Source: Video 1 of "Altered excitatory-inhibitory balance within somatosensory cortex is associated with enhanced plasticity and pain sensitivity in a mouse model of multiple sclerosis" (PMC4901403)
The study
The authors use experimental autoimmune encephalomyelitis (EAE), induced in female C57/BL6 mice by immunising with a myelin peptide (MOG 35–55) in complete Freund's adjuvant (CFA) plus pertussis toxin, and examine the primary somatosensory cortex (S1) early in disease.

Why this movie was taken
It compares representative responses in naive mice, CFA controls (adjuvant and pertussis toxin, no MOG) and EAE mice 7–9 days after induction, before clinical signs. The right S1 of urethane-anaesthetised mice was imaged through a thinned-skull window about 3 mm wide while the left hindlimb was vibrated (100 Hz, 1 s). No dye is used: the signal is the brain's own green flavoprotein fluorescence, an index of neuronal energy metabolism and activity. Pseudocolour shows percent change from the pre-stimulus baseline; brighter, warmer colours appear to mean higher signal. Recordings were 4 frames per second for 7.5 s, stimulus after the first second, averaged over repeated trials. Group labels are printed top left; the groups seem to follow one another. Movie playback timing, colour range and scale are not given.

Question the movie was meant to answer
How does the S1 signal change over space and time after hindlimb vibration, and does it differ between the groups?

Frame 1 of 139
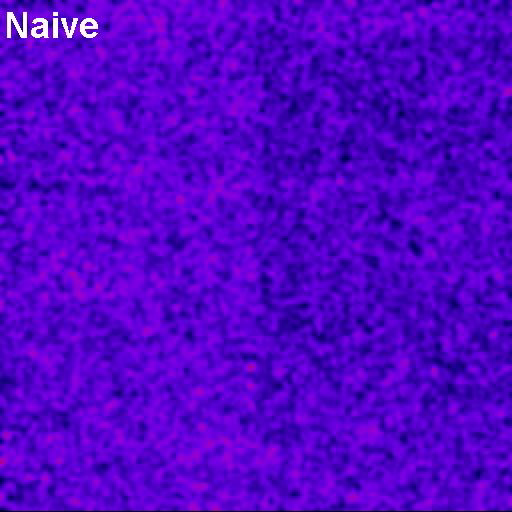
The primary somatosensory cortex of a healthy, naive mouse is at rest here, before any evoked response to the hindlimb. Its layered excitatory neurons, inhibitory interneurons and astrocytes map the opposite side of the body. Vibration of the left paw excites mechanoreceptors, whose signals ascend myelinated dorsal-column axons, cross in the brainstem and reach the right S1 through the thalamus. Synaptic currents and spikes then load cells with sodium and calcium; pumping these out costs ATP, so mitochondria speed up respiration. Flavoproteins fluoresce green when oxidised, so a rise in signal reports this metabolic demand, mostly from the upper layers, rather than spikes themselves. In other work, the flavoprotein rise peaks within about a second or so, and a later dip can reflect slower metabolism and blood-volume changes.

The experiment asks whether autoimmunity against myelin, or the adjuvant alone, alters this response before clinical signs appear. In this frame the signal stays low, with fine-grained scatter across the window and no focus that would mark a hindlimb area. The faint difference between the two halves changes in a straight step at the middle of the window, so it comes from the camera and not from a cortical boundary. Because the map shows change from baseline, a flat field means no added activity, not silent neurons.

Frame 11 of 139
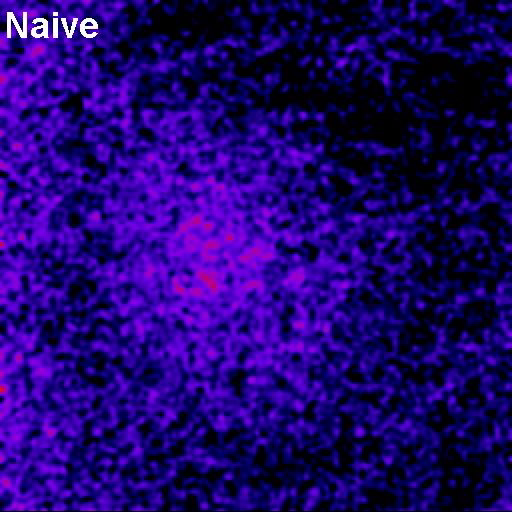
The naive hindlimb cortex has answered the vibration and is already recovering. Thalamic input probably excited layer 4 and then the upper layers, driving mitochondria to oxidise their flavoproteins. The signal first rose weakly at one focus, then strengthened abruptly and spread across most of the window, with its maximum still at that focus. Horizontal axons between upper-layer pyramidal cells could carry excitation this far, although scattered light or a shared background change could widen it too.

The outer response then collapsed first, leaving a compact hindlimb focus that has now faded to a weak patch. This fits falling synaptic drive, helped by adaptation and inhibition, while renewed supply of reducing fuel returns flavoproteins to their reduced, dimmer state.

Cortex on one side of the focus is now darker than just before the response. Increased blood volume absorbing the light, or the metabolic dip, could explain this; it does not by itself show neuronal inhibition.

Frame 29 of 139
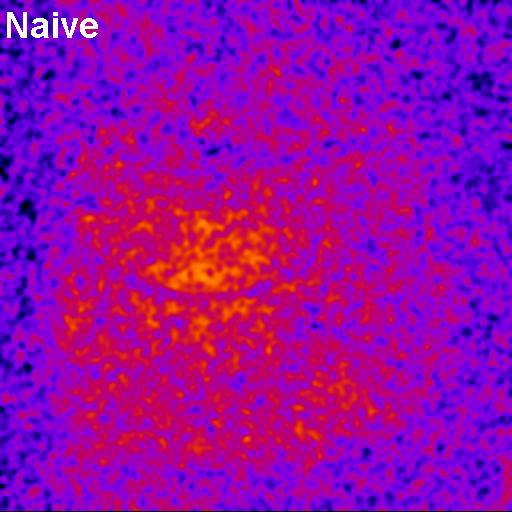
The naive hindlimb cortex completed its recovery, and the movie then replays the same response. After the focus faded, the signal fell below its starting level across much of the window, deepest to one side rather than at the focus, then climbed slightly past rest, most in a marginal patch, before the movie cut back to its opening flat map. The dip extends well beyond the hindlimb focus, which fits dilating vessels whose extra haemoglobin absorbs light, probably combined with flavoproteins becoming more reduced. In awake mouse whisker cortex, correcting for blood absorption removed a similar dip (PMC5759369). It need not mean neurons fell silent.

Flavoprotein oxidation now rises again across most of S1, strongest at the same hindlimb focus, with the margins lagging. This is as expected if thalamic drive is concentrated there while weaker horizontal input, or scattered light, reaches the surround. A thin, dim arc bordering the focus is probably a surface vessel.

Most of these maps match the first run down to their noise, so the cortex has not responded a second time. The repeat neither shows spontaneous reactivation nor confirms reproducibility. It does supply moments the first run skipped, because each run shows only about three of every four recorded maps.

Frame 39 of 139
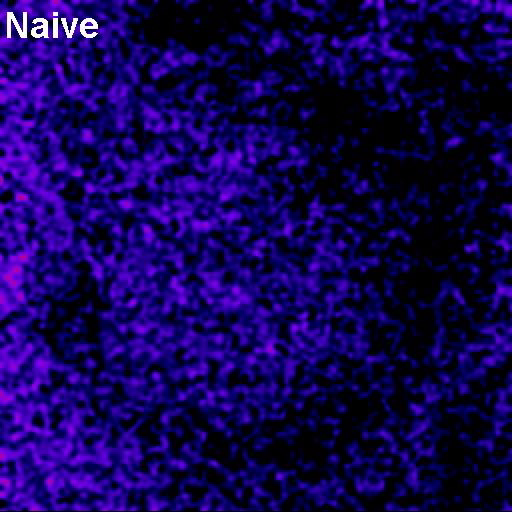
The naive hindlimb cortex moves, in the replay, from strong mitochondrial activation to a metabolic or vascular dip. The widespread flavoprotein signal collapsed first and fastest, while the hindlimb focus shrank and faded more gradually, until no distinct peak remained about three seconds after the maximum. The focus probably outlasts its surround because direct thalamic drive and local recurrent excitation loaded its cells with more sodium and calcium, which pumps take longer to clear. Light scattered from the focus should fade in step with it, so scatter alone cannot explain the broad early response. Brief horizontal excitation remains possible, but a window-wide loss of light to growing blood volume, subtracted from both areas, would also make the weaker surround vanish first.

The signal is now below its earlier resting level over much of the window, deepest to one side. A smaller dark patch lies beside the former focus, toward the brighter margin, perhaps over a vessel. This uneven pattern fits regional blood-volume changes combined with flavoprotein reduction; residual activation may partly offset the dip at the hindlimb site.

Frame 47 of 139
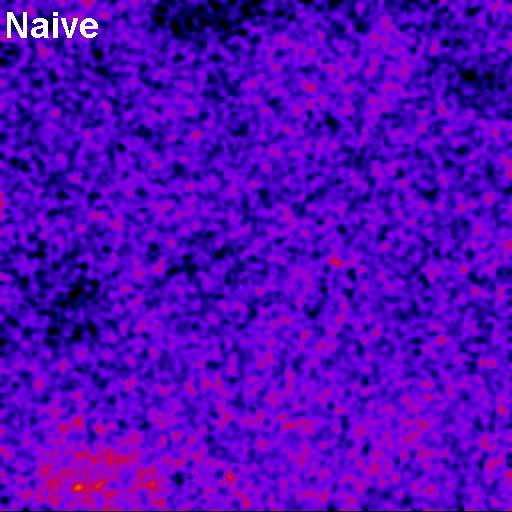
The naive cortex first sinks further into its dip, then recovers almost everywhere. The flavoprotein signal reaches its lowest level a few frames in, roughly five seconds after the response began, with even the remnant around the hindlimb focus nearly lost, then climbs across the window over about a second. Dilated vessels probably return toward resting volume and absorb less light, while flavoproteins return toward their resting redox balance. In other cortical work the blood-volume response lags and outlasts the metabolic one, which fits this late low point.

This rise does not look like another hindlimb response: it has no peak at the focus, and a small dark patch still lingers beside it, perhaps over a surface vessel. The strongest signal lies in a marginal patch that had already stayed brighter during the dip. That area may have had a smaller vascular change, or it may reflect slow background drift. The marginal and dark patches persist throughout, so the climb belongs to one recording. Even the resting maps differ from each other as wholes, so a shared fluctuation of the window could still steepen it.

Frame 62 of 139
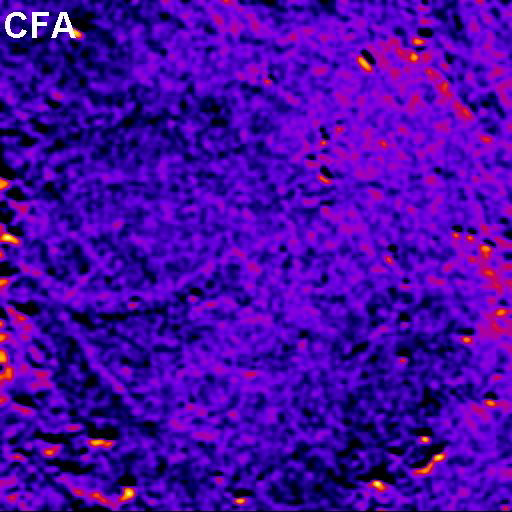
The cortex of the adjuvant control (CFA) mounts a strong hindlimb response from a flat resting state, then recovers unevenly. Sensory drive, and so mitochondrial demand, evidently survives adjuvant and pertussis toxin without MOG. Flavoprotein signal rises abruptly in one focus, with a weaker extension to a second patch, perhaps a connected sensory or motor field; in urethane-anaesthetised rats, paw stimulation also spreads well beyond the classical paw map (PMC3400596). Two dim bands cross the focus, probably surface vessels, over which the light carries less of the tissue's response.

The focus holds its peak for most of a second, then loses most of its signal within the next second and fades into its surround, as expected when synaptic drive and ion pumping subside. The window then wavers: the side away from the focus falls below rest, the signal rebounds almost everywhere, most in the distant patch and along the margin beside it, and falls again, now taking the focus just below rest. The distant patch outlasts the focus, perhaps because its vascular dip is smaller. A rebound this broad, with no hindlimb focus, is more likely a shared vascular, breathing or lamp fluctuation than renewed drive.

Paired bright and dark specks that persist after the response suggest slight brain movement, so fine edges are unreliable. One example cannot establish a group difference.

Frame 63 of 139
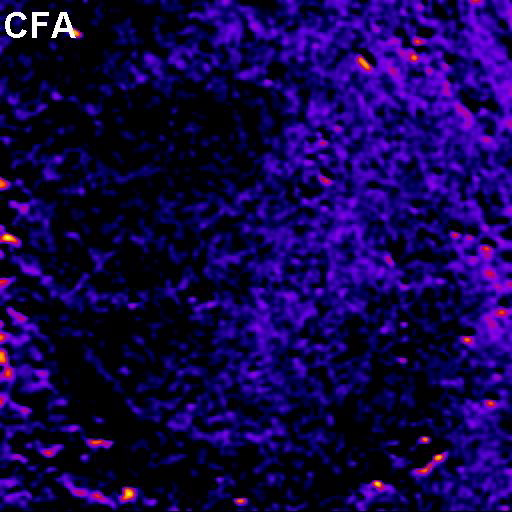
The CFA control's cortex sinks into a deep post-response dip, and the fall spans nearly the whole window. Even the patch that outlasted the hindlimb focus loses much of its flavoprotein signal, though it and a band through the middle stay above the darkest areas. That patch is therefore probably not holding a sustained activation of its own. The former focus and the tissue far from it lose similar amounts within a quarter of a second. Dilating vessels and slowing respiration usually act over seconds, so much of this step is probably a shared breathing, vascular or lamp fluctuation. It adds to a slower regional dip, in which extra haemoglobin absorbs light and flavoproteins become more reduced. Reduced neuronal activity is not excluded.

The paired specks stay in place while the tissue around them darkens, so new brain movement is unlikely to cause the drop.

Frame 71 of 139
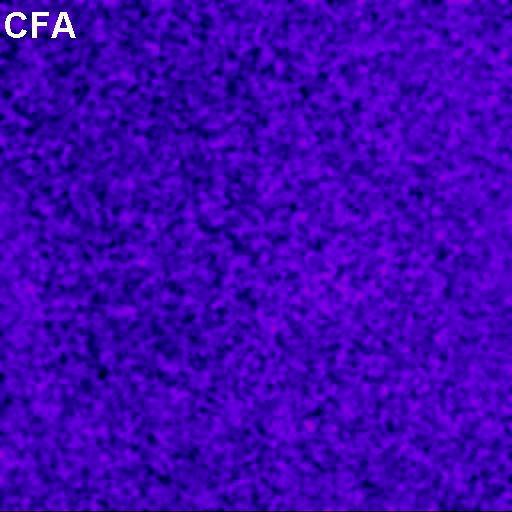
The CFA control's cortex stays in its late dip but fluctuates as a whole. The flavoprotein signal almost vanishes, partly returns, falls again, then rises across the window, most in the region that was already brighter. Vessels changing volume and mitochondria resetting their redox balance usually act over seconds, so a dip with such reversals is not one smooth vascular recovery. Pulse, breathing or lamp fluctuations would shift the whole window like this. They are more likely than spontaneous network activity, known under urethane, because averaging over trials dilutes events not locked to the stimulus. The resting maps at the start of this recording also differed from one another as wholes, which fits a non-neuronal background.

The final even, low map is the CFA recording's own opening map shown again, so it is not completed recovery: the paired specks, fixed through every fluctuation, vanish in one step along with the regional pattern. The last map before it still lay slightly below rest on average and lowest near the former hindlimb focus, so the recording ends before the cortex has fully recovered.

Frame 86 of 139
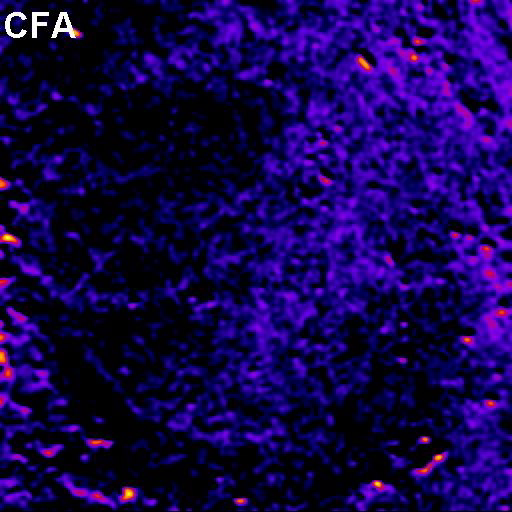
The adjuvant control's hindlimb response is replayed, from rest into a dip that now includes the territory that was most active. Flavoprotein oxidation begins weakly at the hindlimb focus and, already by then, in the distant patch. Fast cortical connections or parallel thalamic input could recruit both together; sampling four times a second cannot separate them. The margins lie below rest in that first map, as a small window-wide drop would also produce. The focus then intensifies sharply, crossed by the same dim vessels, before most of its excess is lost while a moderate, widespread signal lingers, dips, rebounds most strongly around the distant patch, and falls.

The late fall is deepest over the focus and neighbouring cortex, while the distant patch and central band stay brighter. This partial match to the active map suggests locally coupled blood-volume increase and flavoprotein reduction, added to a window-wide change. Inhibition could also follow the active map, so it is not excluded.

Most maps are identical to those of the first CFA run, so this is the same response and not an independent one.

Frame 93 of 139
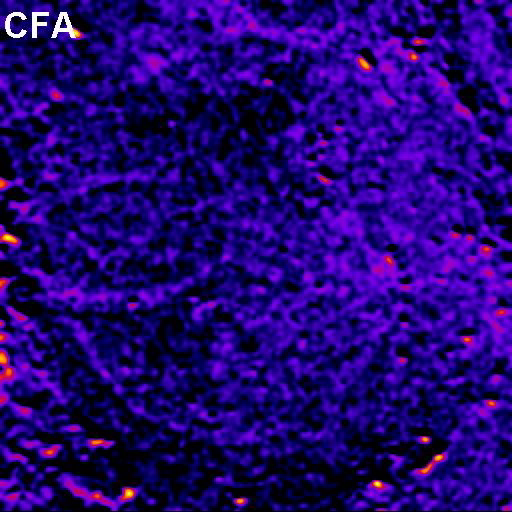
The CFA control's cortex passes through the trough of its late dip and recovers unevenly. Flavoprotein signal nearly disappears, partly returns, falls again, then climbs over much of the window, with the least-depressed side leading. In the last step the darker territory near the hindlimb focus begins to catch up while that side hardly changes. This fits extra blood volume and flavoprotein reduction clearing later where the response was strongest, and a dark patch between the focus and the distant patch still lags.

Thin bands near the focus now stand slightly above the tissue around them. They are probably the surface vessels that looked dim during activation: light from over a vessel may carry less of the tissue's change in either direction.

The fluctuations repeat because the recording is being replayed, so their recurrence says nothing about a cortical rhythm. Residual breathing, vascular or lamp variation remains the most plausible cause of the reversals.

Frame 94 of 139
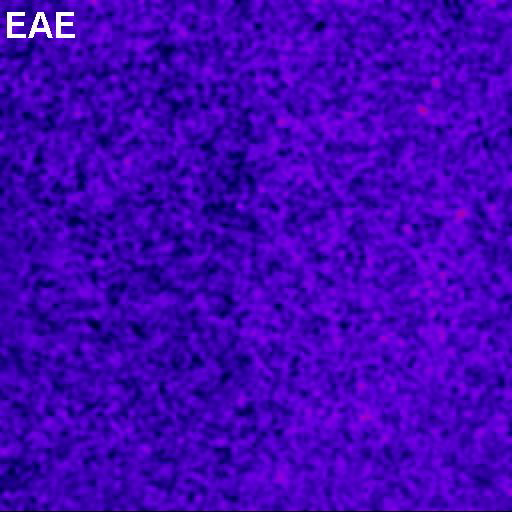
The cortex of an EAE mouse is now shown, at rest before any visible hindlimb response. Its flavoprotein signal is low and nearly even, with no focus. The change from the CFA control's dip is a switch of animal, not a recovery, and a flat map of change from baseline cannot show whether resting activity or metabolism is already abnormal. Its level and fine noise match the resting maps of the other two groups, which suggests a shared display scale.

In this model, MOG-reactive T cells are primed in lymphoid tissue during the first week and begin reaching the central nervous system around the time clinical signs start. Microglia in EAE brain already raise TNF and chemokine transcripts before motor signs (PMC8275680). Such early inflammation could strengthen excitation or weaken interneuron inhibition, giving a larger or longer cortical response. Damaged myelin or impaired mitochondria could instead weaken or delay it. Because CFA mice also received adjuvant and pertussis toxin, a difference from them would point toward the MOG-directed response. The slightly higher signal in one half begins at the middle of the window and comes from the camera.

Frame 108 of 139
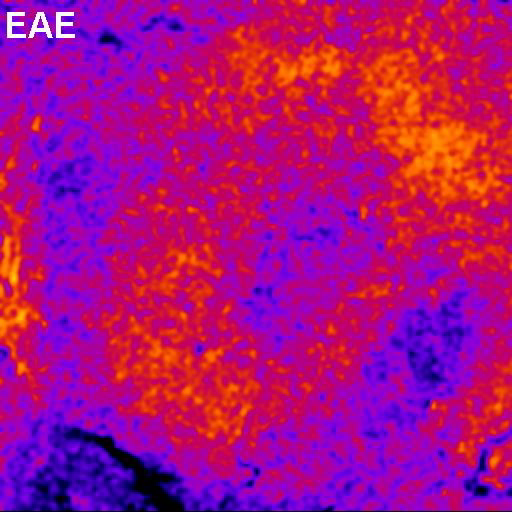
The EAE mouse's hindlimb cortex responds very strongly, widely and for longer, so the sensory pathway can still drive it before clinical signs. From rest, flavoprotein oxidation rises abruptly in a broad focus and in a distant patch, then grows further and joins them; surface vessels cross the active tissue as dim bands. The resting maps suggest a shared display scale. On it, the focus at least doubles the CFA rise before saturating, and stays above a level the naive and CFA foci held for about 1.5 and 2 s for nearly 4 s. Cytokines from activated microglia may have strengthened excitation or weakened interneuron inhibition, letting the same input recruit more of the cortex. Altered mitochondrial or vascular coupling could also enlarge or prolong the signal, and saturation hides the true peak.

The margins are darkest as the focus first lights up, then brighten as it expands. Early surround inhibition is possible, but the CFA margins also fell at onset, so it is neither proven nor specific.

The focus then contracts inward and fades over about two seconds. While it fades, cortex around it rebounds, and an outlying arc of tissue becomes at least as bright as the former focus. This could be late activity or a shared upward fluctuation added to regional recovery. A dark patch beside the focus, a dark vessel-like strip and the tissue beyond it mark the start of a probable blood-volume dip.

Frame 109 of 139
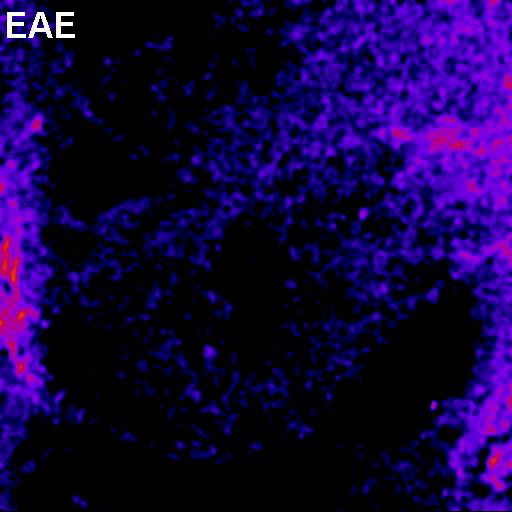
The EAE cortex drops from its lingering signal into a deep dip across almost the whole window. The moderate signal seen at frame 108 is therefore not a sustained activation of the whole territory. Flavoprotein signal bottoms out through the middle and along the margin with the vessel-like strip, and the separate patch that was already dark enlarges. The best-preserved region is the one that held the strongest residual signal, while a weaker residual patch nearly disappears. This fits regional differences in late metabolism and blood volume, with extra haemoglobin absorbing light and flavoproteins becoming more reduced, beneath a window-wide fall.

The CFA control fell similarly at frame 63, so this pattern is not specific to EAE. The movie skips one recorded map here, so the fall took about half a second and was less instantaneous than it looks. That is still fast for dilation alone, and breathing, vascular or lamp variation could contribute. The dip's true depth is hidden because much of the map has reached the bottom of its range, so the groups cannot be compared here.

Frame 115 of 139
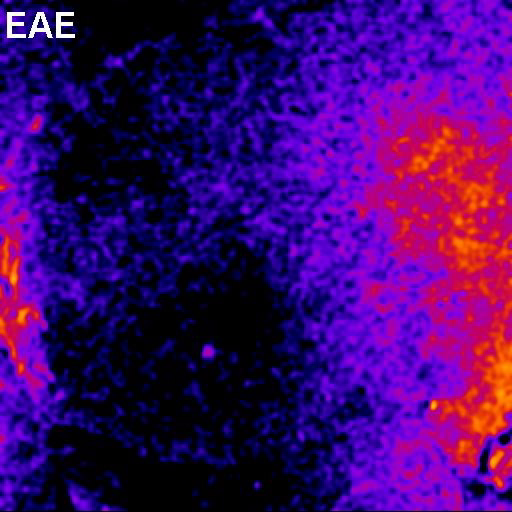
The EAE cortex sinks to a deeper trough, then recovers very unevenly. Flavoprotein signal all but vanishes except at the margins, hardly changes in the next frame, then climbs over one side of the window. Recovery is strongest around the region best preserved at frame 109. The separate dark patch beside it catches up within a few frames, so its deficit was reversible, as expected if extra haemoglobin had been shading it. The middle and opposite side stay near the bottom of the range, perhaps because more blood volume or flavoprotein reduction persists there.

This is probably not renewed hindlimb activation: the rise is a broad slope toward the edge without a compact focus, and the fixed specks suggest the same recording continues. The bright side now exceeds its earlier resting level, which could reflect a vascular rebound, late oxidation or baseline drift. The climb looks like a jump because a recorded map is skipped; it took about half a second. Part of it may still be a shared fluctuation, and the CFA control had a similar collapse and side-led recovery, so neither feature is specific to EAE.

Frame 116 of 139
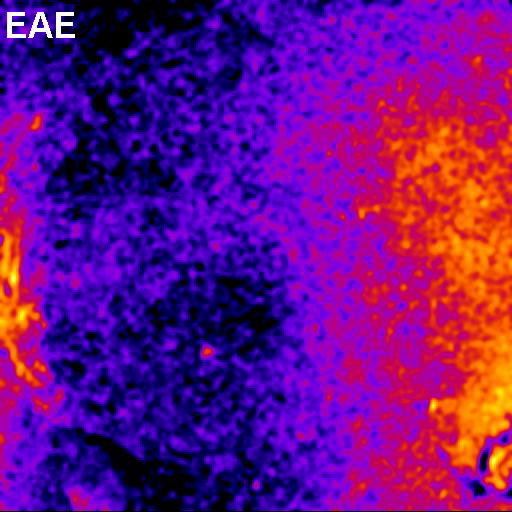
The EAE cortex continues to climb out of its dip, and the rise now reaches the middle and opposite side, which were still near the bottom of the range at frame 115. Their deficit was therefore at least partly reversible, as expected if extra haemoglobin clears or flavoproteins become reoxidised toward their resting balance. The already bright side also rises, so the slope across the window survives: a shared increase has been added to the regional pattern rather than the depressed tissue simply catching up.

A rise this widespread in one step again suggests a breathing, vascular or lamp contribution on top of slower recovery. No compact hindlimb focus forms, so renewed sensory drive is unlikely. A patch in the middle and the dark vessel-like strip still lag, perhaps where blood volume stays raised. The fixed specks also brighten in place, which fits a window-wide change within the same recording and not a switch to a new baseline.

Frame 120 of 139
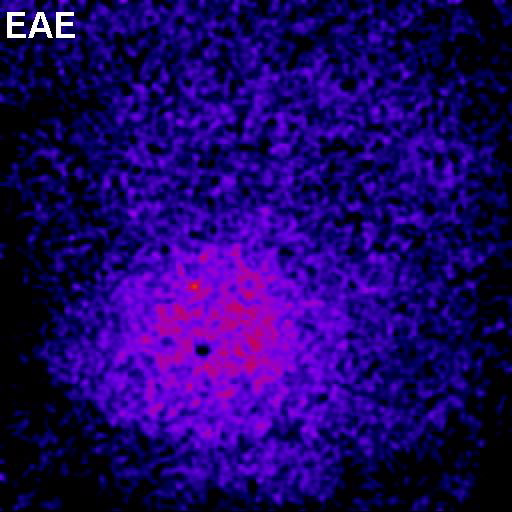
The EAE cortex finishes the late rise of its first showing, and the movie cuts back to rest to replay the response, now including its earliest moment. The last late map brightens almost everywhere. Its side-to-side slope, vessel-like strip and fixed specks then vanish in one step, because the flat map is an opening map of the same recording and not completed recovery.

From that rest, flavoprotein oxidation rises in one rounded focus, strongest at its centre. The first run skipped this map. Thalamic input has probably recruited layer 4 and upper-layer neurons there, whose ion pumping speeds mitochondrial respiration. The distant patch is not yet above rest, so the focus leads at this stage.

Meanwhile the margins fall well below rest, and so, more mildly, does most cortex outside the focus. Surround inhibition could lower excitatory demand there, but a window-wide drop would do the same, and vascular dilation is usually slower than this. The CFA margins were also low in that animal's first response map, so the deficit is not unique to EAE. The small dark spot inside the focus lies at a formerly bright fixed speck, so it is probably a surface feature or motion effect, not silent cortex.

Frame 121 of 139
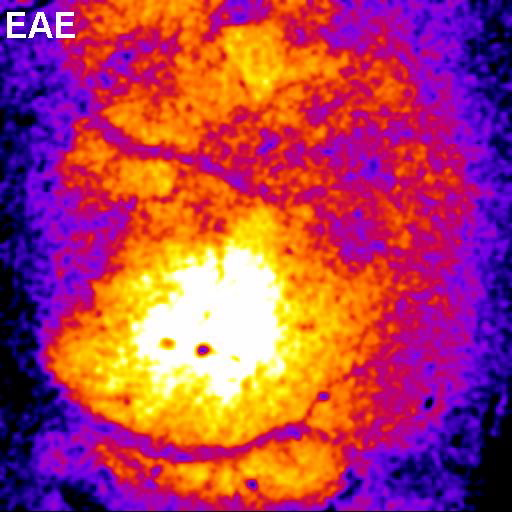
The EAE hindlimb cortex passes from weak recruitment to near-maximal mitochondrial activation within about half a second; one recorded map is skipped here. Continuing thalamic drive and recurrent excitation among upper-layer neurons probably build up the ion load, so respiration oxidises flavoproteins faster than fuel re-reduces them. The signal saturates the centre of the same focus and grades outward, while separate patches light up beyond it, probably connected sensory or motor fields reached by horizontal axons or parallel thalamic input. A lamp or breathing change would not produce this patchy map, although scattered light may blur it.

Tissue near the focus that was at or below rest at frame 120 now rises, while the outermost margins stay low. Any early surround inhibition near the focus was therefore brief or overridden.

Surface vessels emerge as sharp dim bands. Constant haemoglobin absorption would cancel in a percent-change map, so light over vessels probably carries less of the tissue response, or the vessels are starting to dilate.

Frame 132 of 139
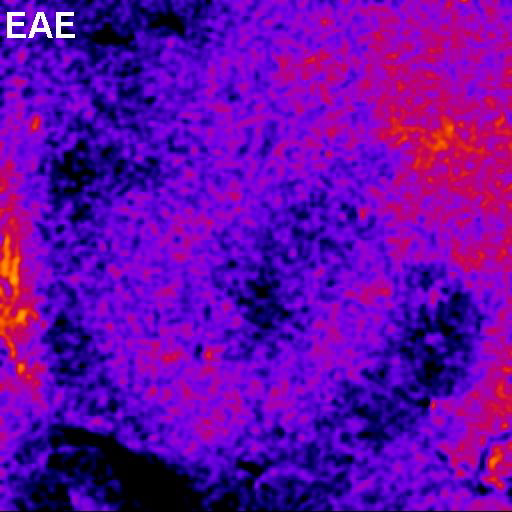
The replayed EAE hindlimb cortex reaches its widest activation, then recovers into a dip. Flavoprotein oxidation saturates the focus and distant patches, and even the outer margins rise, so their early deficit lasted little more than a second. A window-wide shift may add to spreading horizontal excitation. The focus stays saturated for well over a second and then collapses, the distant patches dropping first, while the focus fades over several frames as its cells probably finish pumping out ions and flavoproteins are reduced again.

The recovery is interrupted away from the focus: an outlying arc of cortex brightens again until it exceeds the still-fading focus, and a dark patch beside the focus briefly recovers with it. These changes are therefore partly local, from late activity or locally clearing blood volume, although a shared upward fluctuation may add to them. Then everything drops together, and the dip includes part of the most active tissue.

The surface vessel bordering the focus loses its dark contrast as activation ends, which favours light over it carrying less tissue response, rather than progressive dilation. A separate vessel-like strip instead darkens and widens after the peak, as a delayed rise in blood volume would.

Most maps are identical to the first EAE run, so they are not independent evidence of a stronger response.

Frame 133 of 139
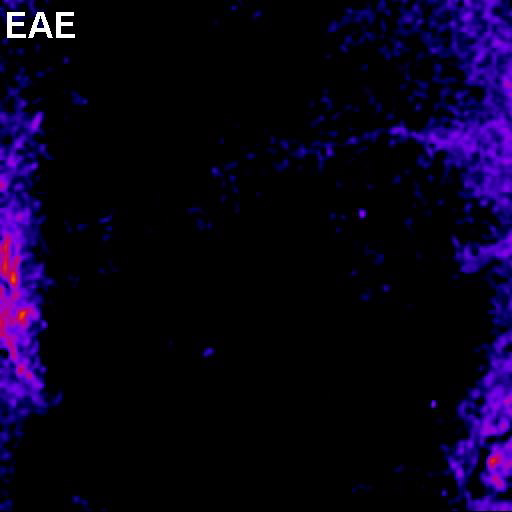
The EAE cortex falls into the trough of its late dip, with flavoprotein signal dropping to the bottom of the range across the hindlimb territory and most of its surround. Dilated vessels with more haemoglobin, plus flavoproteins returning to a more reduced state, probably account for the slower part of this loss. The fall takes about half a second, since a recorded map is skipped here; so broad a drop again suggests an added breathing, vascular or lamp fluctuation. It need not mean that neurons fell silent, and the flattened map hides whether the focus is now deeper than its neighbours.

The fall is not perfectly uniform: the best-preserved side loses much of its signal, while bright streaks along the opposite margin lose less. Those streaks may come from motion or less responsive tissue at the window edge, rather than persistent activity.

A thin, branching line now stands just above the darkened tissue. It is probably a surface vessel, which supports the idea that light over vessels carries less of the tissue's change in either direction.

